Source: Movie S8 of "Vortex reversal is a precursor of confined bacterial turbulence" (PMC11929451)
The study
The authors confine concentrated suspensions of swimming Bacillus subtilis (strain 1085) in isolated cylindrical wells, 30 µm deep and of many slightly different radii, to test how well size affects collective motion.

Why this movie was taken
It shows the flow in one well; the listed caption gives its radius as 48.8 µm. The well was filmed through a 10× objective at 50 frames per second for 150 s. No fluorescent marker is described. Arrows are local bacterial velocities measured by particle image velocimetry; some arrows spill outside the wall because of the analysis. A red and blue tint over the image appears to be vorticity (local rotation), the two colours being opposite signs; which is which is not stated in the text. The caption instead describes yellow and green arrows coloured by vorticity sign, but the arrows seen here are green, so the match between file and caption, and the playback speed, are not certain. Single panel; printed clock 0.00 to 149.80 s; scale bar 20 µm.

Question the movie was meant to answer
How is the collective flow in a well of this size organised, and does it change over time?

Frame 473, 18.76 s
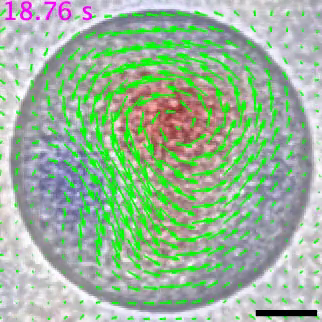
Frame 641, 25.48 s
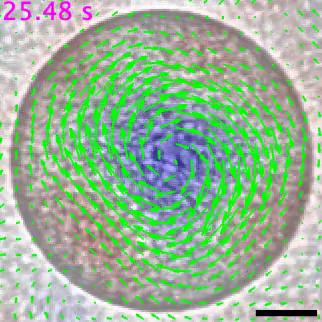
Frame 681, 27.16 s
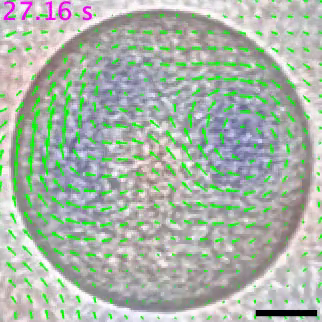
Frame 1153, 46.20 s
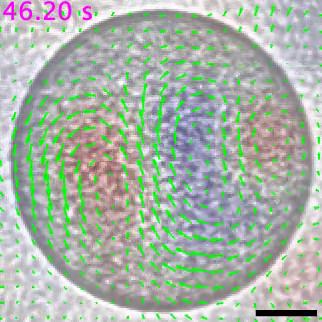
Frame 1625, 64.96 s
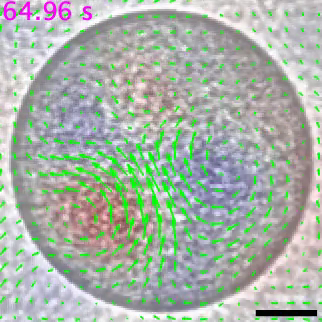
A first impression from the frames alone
A four-swirl state recurs, in both sign arrangements, and may carry order that net rotation hides. Seen: the bacteria repeatedly form four or nearly four swirls of alternating sign. At 64.12 s clockwise patches lie upper left and lower right, with counterclockwise patches lower left and upper right. At 94.08 s the signs are swapped: counterclockwise upper left and lower right, clockwise lower left and at the right. Near-fourfold versions appear at 8.40, 64.96, 81.20, 106.96, 147.28 and 149.80 s, several during weak flow. The summary looked for a rhythm only in inner rotation, to which a balanced four-swirl pattern contributes almost nothing. Inference: the four-swirl pattern could be a preferred mode of this round well that pulses, changes sign and acts as a gateway between handedness states, rather than random debris of a broken vortex. Known: flow in a disc can be decomposed into angular modes that may gain instability one by one as radius grows.

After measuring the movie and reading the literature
Four-swirl flow recurs, but without detectable order
Swimming bacteria in this one round well do form brief four-swirl patterns, but these last about half a second and show no detectable rhythm, preferred orientation or link to reversals, fitting the chaotic well that this mislabelled film shows.

Bacteria confined in a round well can swirl as one vortex, a counter-rotating pair or four alternating swirls. The first reader saw the four-swirl form recur in two sign arrangements and proposed a preferred, pulsing state that leads from one handedness to the other.

What was not tested comes first: this is one well, sampled every 0.28 s, with vorticity read from colour rather than the authors' velocity fields. No second 49.5 µm well was available.

The pattern exists. Of the eight named times, one (64.12 s) is clearly fourfold, six are mixtures and one is not fourfold. Over 150 s there are 26 bouts averaging 0.52 s, no more than independently shifted modes produce, and strongly fourfold frames are rarer than that null. The method recovers the published mode peaks and finds no fourfold bouts in the steady-vortex film. Bouts recur in two of four other films; one shows none and one could not be measured.

The film is not the well its caption names. Its rotation matches SI Fig. S5, the 49.5 µm turbulent well, in 14 of 14 extrema, r=0.998 against 0.62 for the best shifted match.

The proposed order was not detected. The nominal 0.44 Hz rhythm disappears under a better noise model (p=0.72), and orientations of 15 separated bouts are compatible with uniform (p=0.52). At 40 reversals fourfold energy is ordinary, 0.92 of its mean, and handedness changes across bouts as often as at other moments of weak rotation. Against this, three weak correlations with rotation pass an uncorrected threshold in the main film, so faint coupling is not excluded.

The source paper already reports the four-vortex state, shows in simulation that it passes through a dipole to the opposite sign arrangement, and gives the fourfold mode a part in reversals and pulsation. It does not decompose this turbulent well. Brief fourfold prominences of chaotic flow are the best-supported account; the instability that supplies the mode is the paper's theory, not measured here.

One lead remains. In the published four-vortex well, the antiphase shown for 8 s is not detectable over 150 s, and net rotation holds about half the energy, unlike the noise-free theory. The paper itself warns of strong fluctuations, and one well measured from colour cannot settle it.

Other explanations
1. Preferred pulsing fourfold mode that gates handedness (about 4%). For: the three marginal correlations above; successive-bout phase resemblance 0.37 for all 26 bouts. Against: that falls to mean cosine 0.16 for 15 separated bouts; no rhythm under AR(2); strong fourfold frames below chance; reversal timing ordinary; handedness change ordinary.
2. Display, wall or neighbouring-well artefact (about 3%). Against: tint agrees with arrows, published peaks recovered, none in the steady well. For: PIV smoothing of 16 px blurs small swirls.
3. Weak order below detection (about 8%). For: 26 bouts, one well, 3.6 Hz sampling, and the marginal correlations. Against: n=2/n=1 phase lock 0.076 under its null 95% of 0.108. A displaced single vortex can give the triad correlation by geometry (inference).

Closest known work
PMC11929451 (opened, the source; the only paper opened) is nearest: same experiment, four-vortex state, both sign arrangements in simulation, and mode pulsation. Left as new: only a negative mode analysis of the 49.5 µm well and of 150 s rather than 8 s of the 48.8 µm well. PMC6203773 (not opened; opening of abstract only): B. subtilis vortices in pillar arrays. PMC8463610 (not opened; opening of abstract only): simulated vortex crystals. PMC12036972: could not be opened. Six searches gave no closer paper.

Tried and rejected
Rhythm in n=2: gone under AR(2) (p=0.72), also absent in the 48.8 µm well (p=0.65); the 46.7 µm well keeps a 0.65 Hz peak, p=0.019, unexplained. n=1/n=2 antiphase in the main film: r=-0.02, first 8 s +0.49. Quadratic phase locking: below null in main; in files S7 and S5 the rotation-weighted version slightly exceeds its null (0.111 against 0.106; 0.121 against 0.108), at different angles (113 and 24 degrees). Bouts longer than chance: no in main and S7; in S5 the mean of 4 bouts, 0.84 s, exceeds its null 0.73 s, too few to use. Two fixed sign states: p=0.47. Gateway to reversal: within nulls. S10 mode numbers discarded, no tint.

